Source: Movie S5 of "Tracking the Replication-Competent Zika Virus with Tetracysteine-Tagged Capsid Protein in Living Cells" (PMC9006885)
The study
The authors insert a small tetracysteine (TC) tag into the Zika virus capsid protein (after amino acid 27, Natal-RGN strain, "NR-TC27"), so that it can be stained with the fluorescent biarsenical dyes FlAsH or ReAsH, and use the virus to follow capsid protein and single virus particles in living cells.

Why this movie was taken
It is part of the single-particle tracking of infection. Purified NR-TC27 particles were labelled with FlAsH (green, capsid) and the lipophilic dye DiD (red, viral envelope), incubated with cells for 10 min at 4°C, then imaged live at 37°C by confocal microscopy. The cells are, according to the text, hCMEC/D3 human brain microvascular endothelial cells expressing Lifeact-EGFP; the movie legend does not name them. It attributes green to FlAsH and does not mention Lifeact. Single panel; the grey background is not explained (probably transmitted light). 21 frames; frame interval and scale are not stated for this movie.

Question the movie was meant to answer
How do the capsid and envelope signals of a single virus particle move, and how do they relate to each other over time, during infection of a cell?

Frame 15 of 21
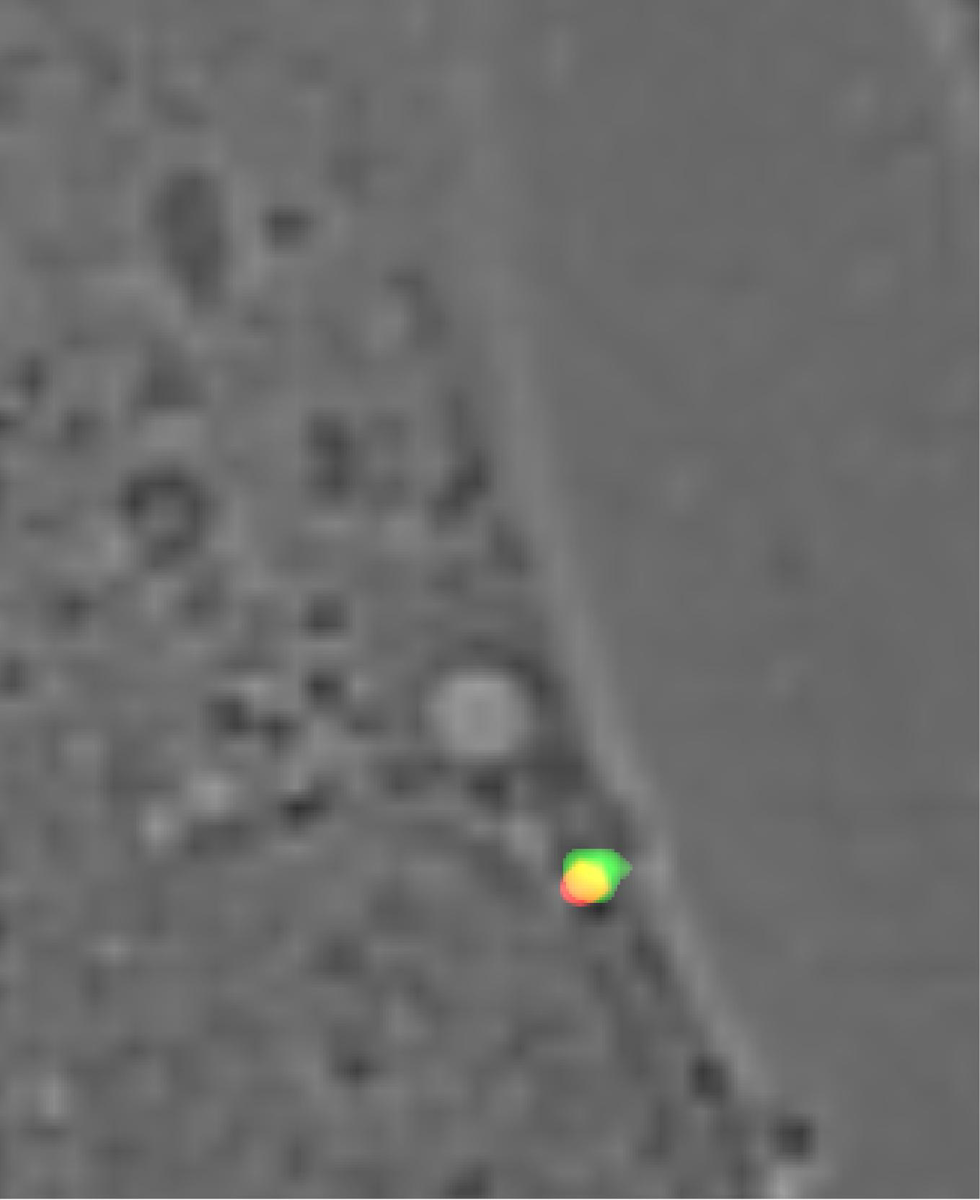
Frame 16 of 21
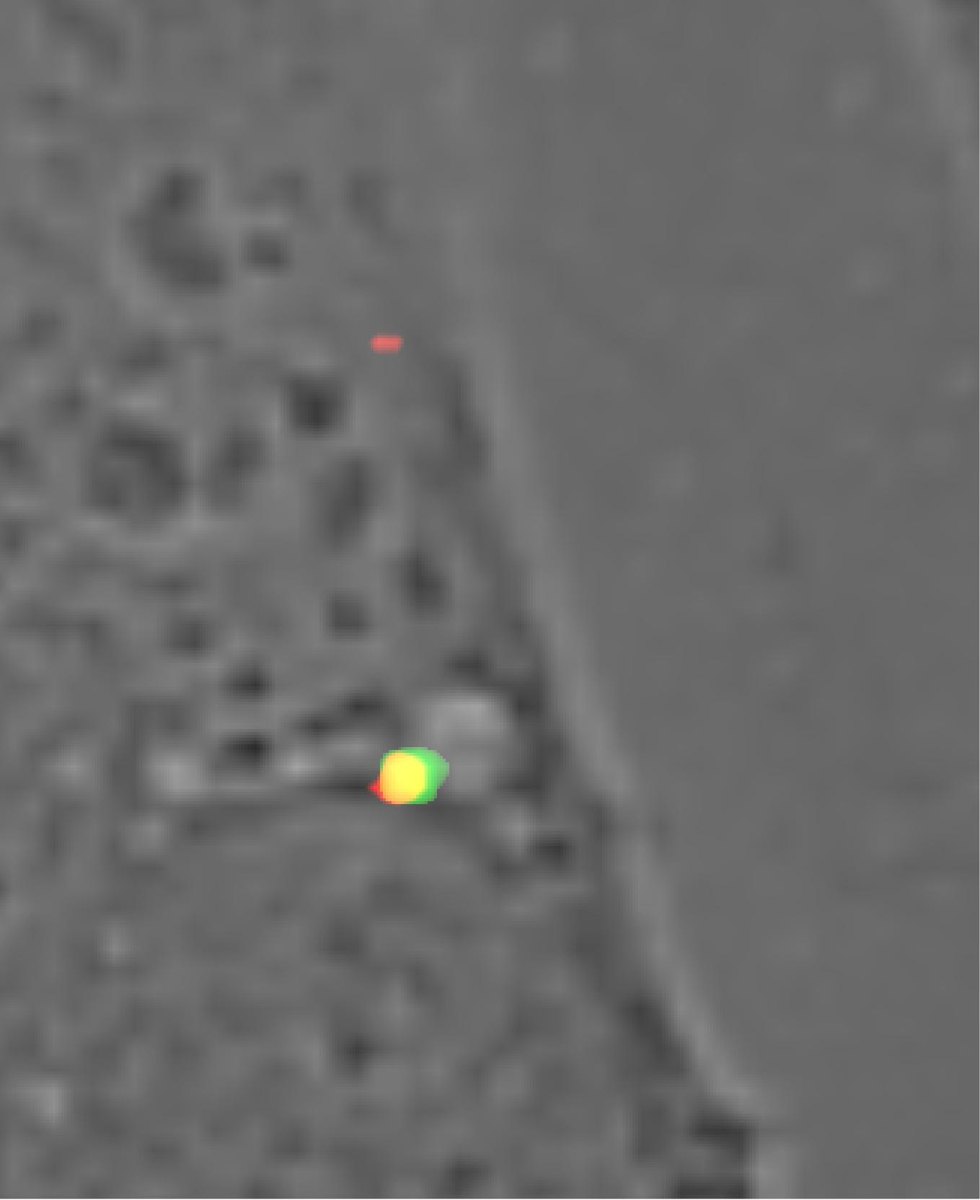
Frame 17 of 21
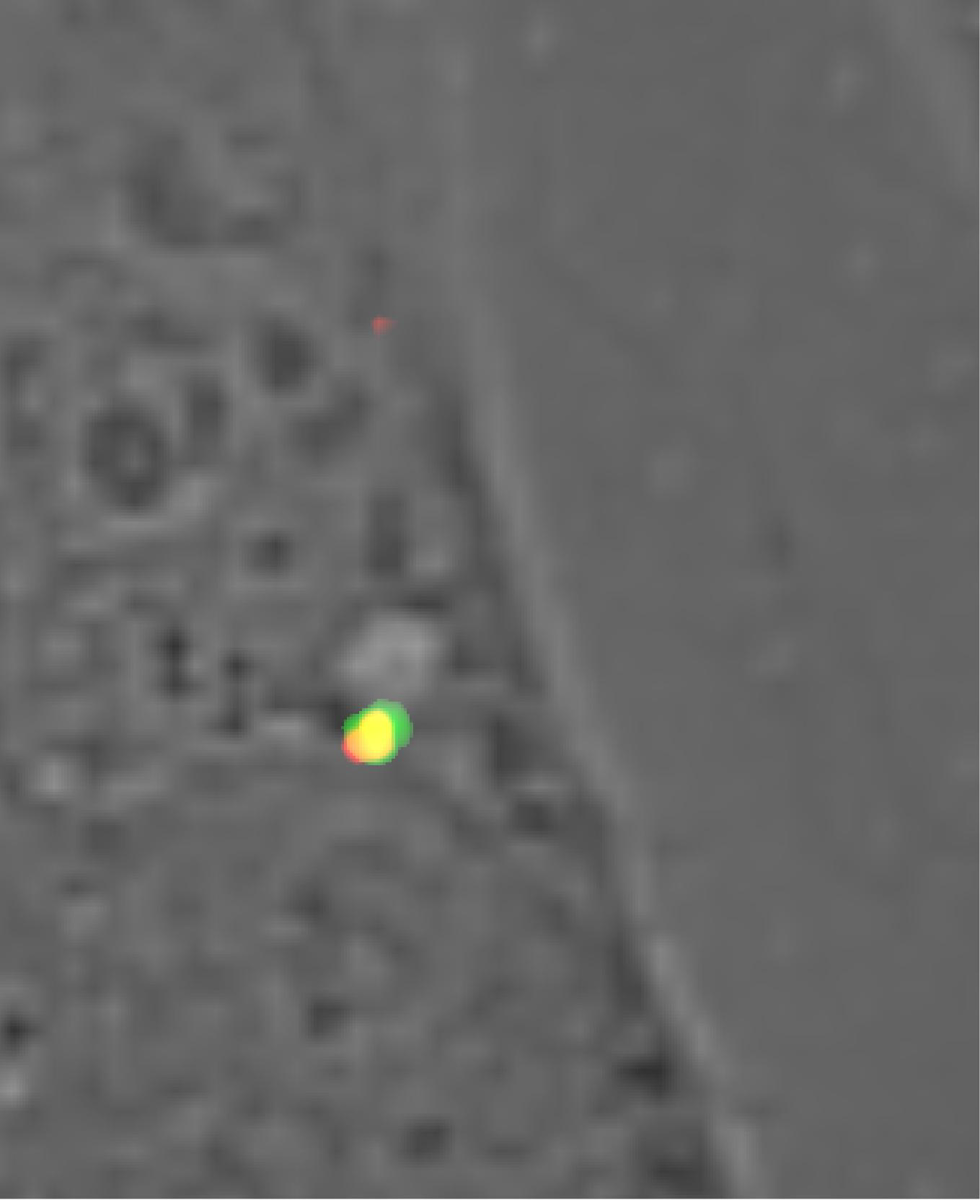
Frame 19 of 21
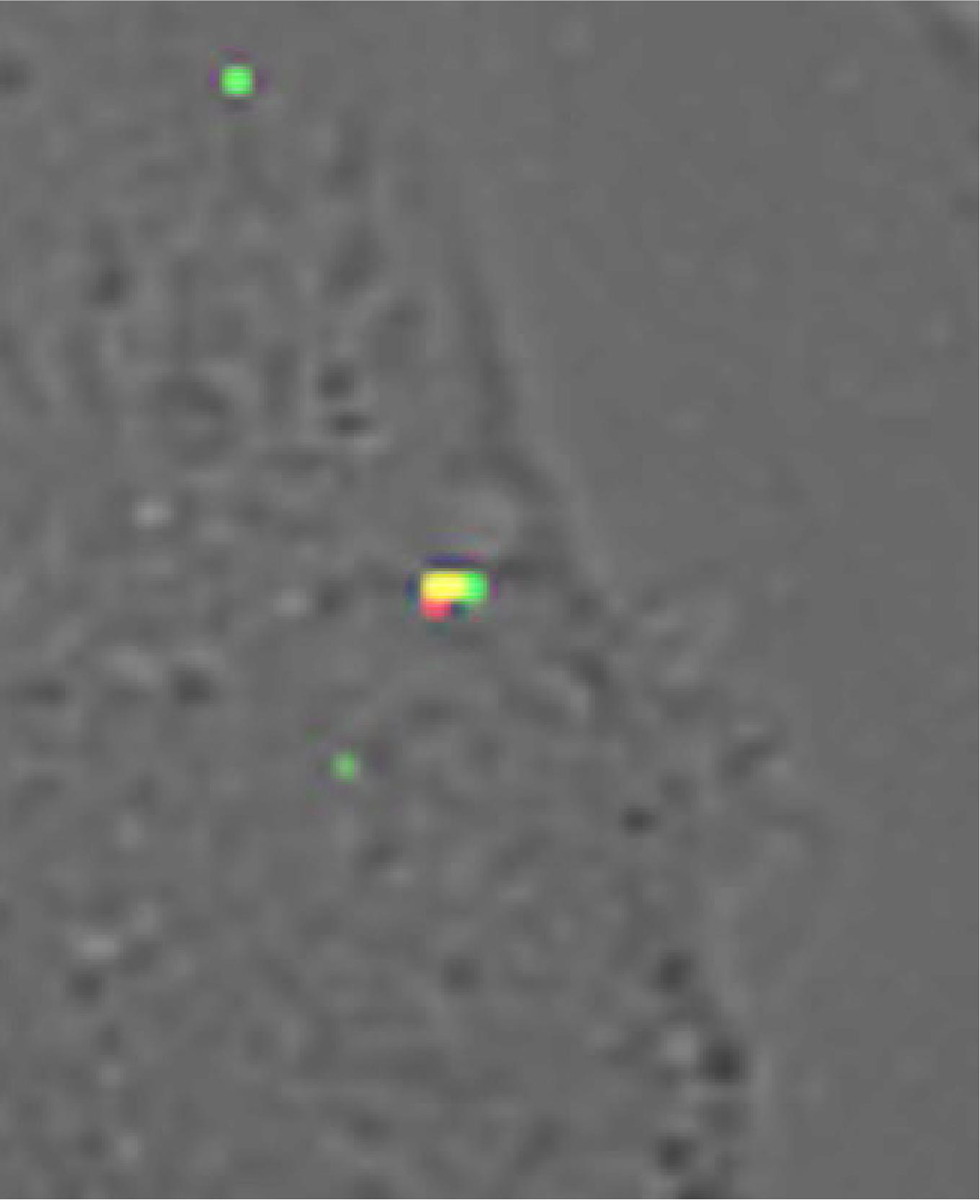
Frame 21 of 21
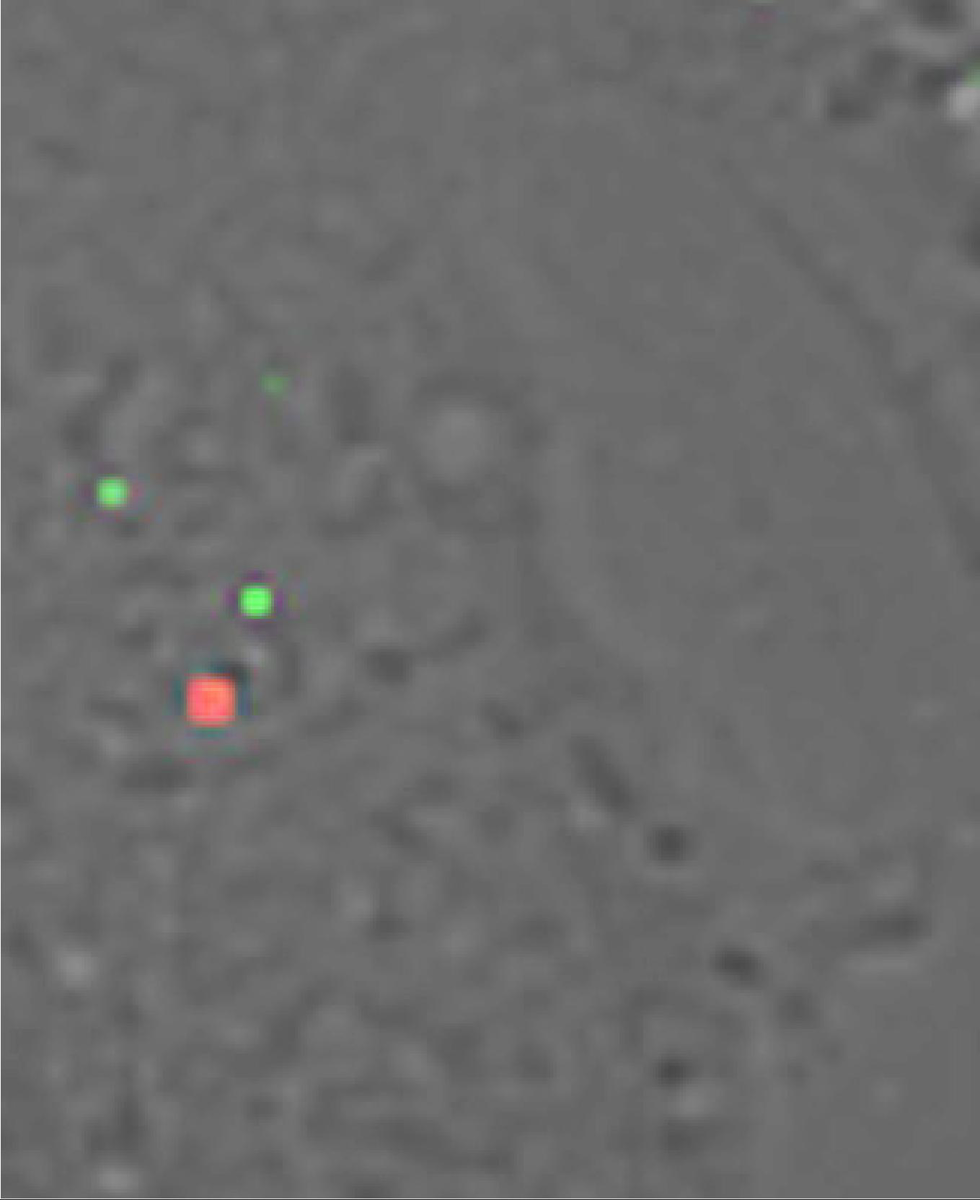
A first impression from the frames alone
Capsid and envelope dye part late, after travelling together for about 30 min. Frames: FlAsH-capsid and DiD overlap through frame 19, touch only as side-by-side spots in frame 20, and are clearly apart in frame 21. DiD stays compact and lies farther inward, while the capsid spot is much smaller than before. Known: acid-triggered envelope fusion in endosomes should free the core and leave the lipid dye in the endosomal membrane. Inference: this order fits transport of an intact virion followed by core release near the nucleus. Two labelled particles parting from one carrier, or a wrong link to another capsid-only spot, would look the same. The magnification and display also change at frame 19.

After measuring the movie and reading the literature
Zika capsid and envelope signals part late
In one double-stained Zika particle the overlap of capsid and envelope signals is lost about half an hour into infection, as the authors report, but the image display changes at that moment and the green dot taken for the freed capsid looks the same as unrelated background dots nearby.

The test this claim most needs, raw two-channel data at constant display through the parting, cannot be run; nor can fusion-blocked controls or further particles. There is one particle, with two frames after the event.

Flaviviruses are taken up whole and release their core when acid triggers the envelope to fuse with an endosome. A particle with capsid and envelope dyes should therefore stay two-coloured during transport and then part. The first reader saw this at the end of Movie S5.

Loss of overlap is in the pixels. Green touches or overlaps red in 19 of 19 early frames, at centre distances of 5-21 px. In frames 20 and 21 overlap is zero and the nearest green dot is 52 and 109 px away, about 1.2 and 2.5 um by S4's scale bar. No green remains beneath red.

That the green dot is the released capsid is not shown. S5 frame 19 and S4 frame 19 are the same exposure (correlation 0.977), but S5 draws it at a new scale, unsmoothed, with two green dots absent from S4. Frames 16-18 have no green dot besides the particle; frames 19-21 each have at least two. The candidate is the brightest dot in frames 20 and 21, yet within the range of unrelated dots across frames 19-21. Two or three dots strewn through the cell would put one as near by chance about 3-5% of the time in frame 20 and 12-17% in frame 21 (post hoc).

Within S4 green on the particle halves between frames 18 and 19 while red is steady, the largest fall in the series. But the green/red ratio was lower still in frame 1 and varies widely, so this is weak evidence. Fading followed by a wrong link is at least as likely as core release; two particles leaving a shared carrier is a further rival, since single-coloured particles are common in the preparation.

The paper reports the event in its text, shows these frames in Fig 7F and plots the parting tracks in Fig 7G. Its image stamped 31:34 appears to be the one stamped 29:54 in S4, and S5 frame 6 repeats S4 frame 7, so timing is uncertain by about one interval.

The biology is known too: fixed-cell staining showed Zika capsid and envelope separating at 10-15 min in Rab7 endosomes, and dengue particles fuse at a mean of 12.5 min. Verdict: loss of overlap is seen, n=1; its cause is untested; the finding is already in the source paper.

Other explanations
Likelihoods are for the main cause and sum to about 1.
(1) Green fades or drops below cut-off, then a wrong link to a background dot: about 0.4. For: dots of like size and brightness, dots unmasked by the display change, prior halving of green. Against: nearness in frame 20 (3-5% by chance).
(2) Endosomal fusion and core release: about 0.2. For: order of events, compact DiD, known late-endosomal fusion. Against: n=1, no pH, RNA, Rab or inhibitor test; dengue fusion is nearly all over by 17 min and ZIKV capsid/envelope routes part at 10-15 min.
(3) Two labelled particles, or a virion plus aggregate, parting from one carrier: about 0.2. For: single-colour dots are common in the preparation (Fig 7B). Against: none decisive; not testable at this resolution.
(4) Motion between sequential channels, or misregistration: about 0.1. For: steady up-right green offset from frame 1. Against: 109 px is about 5 times the largest earlier offset.
(5) Lifeact-EGFP or other cell fluorescence in the green channel: about 0.1. For: the text names Lifeact-EGFP cells. Against: no EGFP structure is visible in S4/S5, so it would have to be thresholded away.

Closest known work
PMC9006885 (source, opened): same event and interpretation, one particle. Nothing of the finding is left as new.
PMC6500006 (opened), nearest outside the source: ZIKV capsid and envelope, immunostained in fixed Vero cells, travel together to Rab7 late endosomes and separate at 10-15 min; bafilomycin blocks fusion. Differs in being fixed, earlier, with inhibitors. Only a later time (about 30 min, one particle, other cell type) would differ.
PMC2592694 (opened): live DiD dengue particles fuse mostly in late endosomes, mean 12.5 min, nearly all by 17 min; no capsid label.
PMC3764215 (opened): JE-VLP/YFV fuse at about 5 min, lipid dye stays in puncta about 251 s, nucleocapsid delivery is a separate later step; capsid not imaged.
PMC11197921 (opened): single-particle JEV fusion counts, with fusion still rising up to 6 h, so a late event is not excluded; no capsid/lipid parting.

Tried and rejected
Matching S5 frames 20-21 to S4 gave no reliable match (best NCC 0.32 and 0.17), as expected if they lie after S4 ends; a first wide scale search returned no output. Registration between consecutive S5 frames was too weak for absolute tracks, so only same-frame red-green distances are used. The native pixel size search gave no consistent value; that each late green dot is about one native pixel is inferred from its block shape. Misregistration as sole cause is disfavoured by the frame 21 distance. The whole-frame chance estimate was too favourable to continuity, since dots can only be expected inside the cell; a check replaces it. The halving of green as a distinctive event was weakened by a check. Positive control for the green measurement: the particle itself, G-B 152 in the S4 frame where the extra dots read 1.

